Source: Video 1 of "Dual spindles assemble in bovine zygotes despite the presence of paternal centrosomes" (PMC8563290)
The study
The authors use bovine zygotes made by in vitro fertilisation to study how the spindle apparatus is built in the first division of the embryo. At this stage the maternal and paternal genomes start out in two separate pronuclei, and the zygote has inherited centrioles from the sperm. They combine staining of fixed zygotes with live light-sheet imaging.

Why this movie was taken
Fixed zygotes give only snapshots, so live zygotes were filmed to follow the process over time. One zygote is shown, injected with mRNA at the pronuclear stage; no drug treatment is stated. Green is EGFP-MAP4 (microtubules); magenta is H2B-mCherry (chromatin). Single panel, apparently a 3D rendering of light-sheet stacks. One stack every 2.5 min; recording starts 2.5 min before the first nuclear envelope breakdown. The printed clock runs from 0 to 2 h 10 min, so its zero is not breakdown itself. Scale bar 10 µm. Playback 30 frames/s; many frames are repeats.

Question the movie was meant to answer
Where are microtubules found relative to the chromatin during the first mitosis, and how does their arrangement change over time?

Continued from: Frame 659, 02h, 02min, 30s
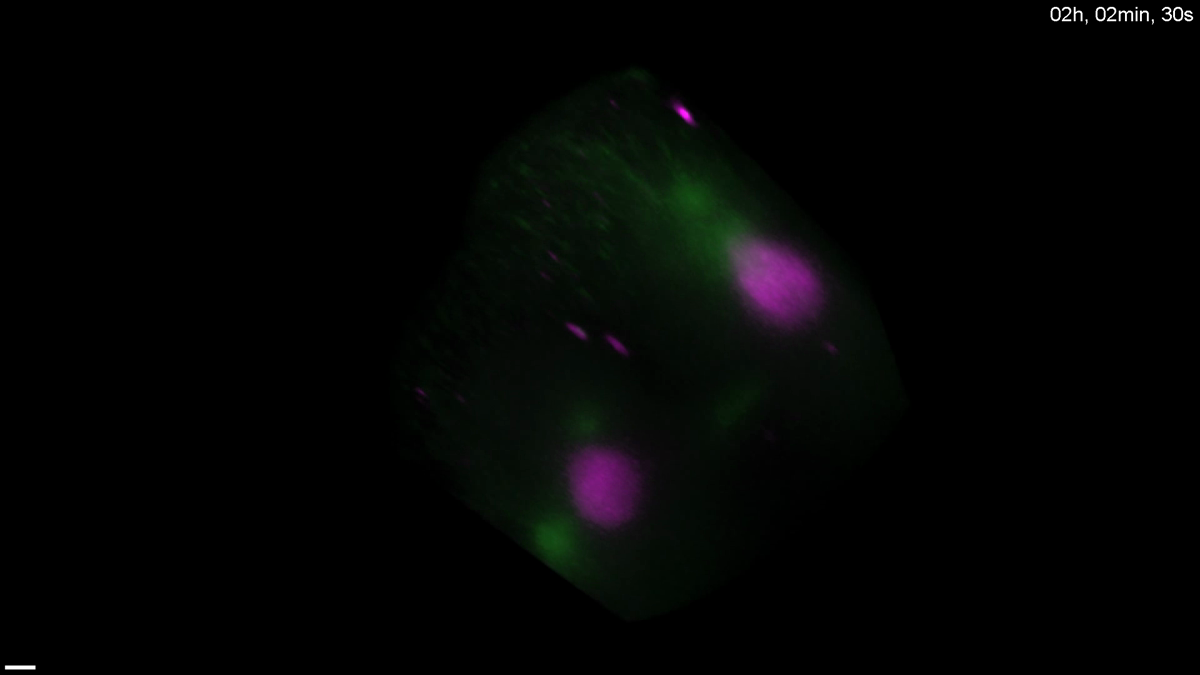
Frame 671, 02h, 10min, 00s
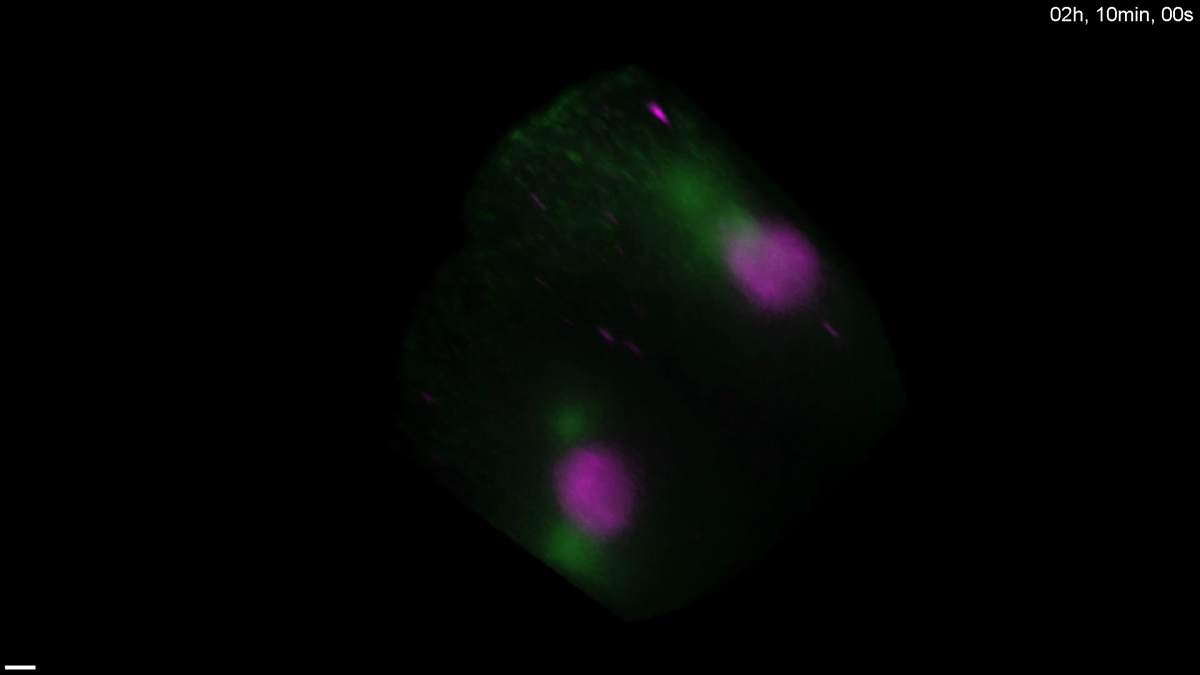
The zygote is completing its exit from mitosis: two daughter nuclei have formed, and microtubules are now organised around them rather than between them. The central bundle remnant vanishes by 2 h 5 min, most likely by disassembly, though it could have moved out of view. Nuclear separation creeps from about 88 to 94 µm. Both nuclei enlarge slightly, and the tapered one rounds up, as expected of import and expansion within a reformed envelope.

The MAP4 focus on the inner side of one nucleus brightens steadily, while that nucleus closes on its outer focus, so two foci now flank it. The other nucleus also has two MAP4 concentrations, one against its edge and one farther out within a shared cloud. A pair in each daughter strengthens the case for centrosome splitting, which could prepare the next division's poles.

The outer notch stays shallow, but a MAP4-poor line now runs from near it between the nuclei toward the opposite flank, uninterrupted once the bundle has gone. This is what two daughter cells pressed together would look like, so cleavage is probable, although without a membrane marker complete cytokinesis remains unproven.

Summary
The zygote builds microtubules around its two parental genomes in turn, joins them into one bipolar spindle, then segregates the genomes together. At 0 min, two MAP4 foci, probably centrosomes, flank the groove between the pronuclei. One pronucleus probably opens at about 2.5 min and gains a bipolar array; the other probably opens by 7.5 min, receives its first MAP4 fibres at 10 min, and by 12.5 to 15 min holds a separate fan of microtubules that shares one pole with the first array. The cleft between the two arms closes by 17.5 min. At 20 min the spindle is broad and bipolar with a two-lobed chromosome band, and by 30 min it is one rounded body with most chromosomes aligned. At 45 min dense MAP4 surrounds a metaphase plate, with both polar foci lying outside it. Anaphase probably begins between 1 h 20 and 1 h 22.5 min; two sets are clear by 1 h 27.5 min. Microtubules then shift into presumed asters and a midzone bundle, and a probable cleavage furrow dents one flank from about 1 h 30 min. The bundle vanishes by 2 h 5 min. By 2 h 10 min two nuclei, about 94 µm apart, each have two MAP4 concentrations beside them and a MAP4-poor line between them. Completed cytokinesis cannot be confirmed.

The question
The movie largely answers this for one zygote. Microtubules start at two foci between the pronuclei (0 min), surround one genome (5 to 12.5 min), then form a second arm through the other (10 to 15 min). The two arms merge from 17.5 to 30 min into one metaphase spindle (45 min). Microtubules later occupy the midzone and outward fibres (1 h 32.5 min) and finally surround the daughter nuclei (2 h 10 min).

So each genome does gather its own microtubules before they merge. The second array was anchored at the shared pole; I did not see it form a clear second pole, so whether it was ever fully bipolar alone is open. Other work on bovine zygotes describes two parental spindles that form independently around each pronucleus, then align and fuse in early metaphase (PMC9528162). Parental identity and mixing cannot be read from H2B.

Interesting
1. The second genome's microtubules lag the first by about 5 min, and one pole serves both arms. Staggered envelope breakdown would explain the delay, because MAP4 haze enters the two pronuclei about 5 min apart. I am confident of the delay, moderately of its cause. Film an envelope marker with paternal chromatin labels in many zygotes, and ask whether delay or failure of the arms to align predicts segregation errors.

2. By 45 min the polar foci lie outside the dense spindle body. Centrosomes may guide where the arrays meet while chromatin supports most microtubule assembly. I am moderately confident of the foci's identity, less so of the mechanism. Label centrioles, ablate the foci, and separately inhibit Ran or augmin.

3. The chromosome sets nearly pause at 35 to 37 µm, then separate from about 44 to 88 µm after 1 h 45 min while the midzone bundle stops keeping pace and fades. Aster pulling could then carry nuclei deep into each daughter; the pair of foci beside each nucleus may also mark centrosome splitting. I am confident of the separation, tentative on both interpretations. Inhibit dynein after anaphase onset, cut the midzone or asters by laser, and track labelled centrioles.

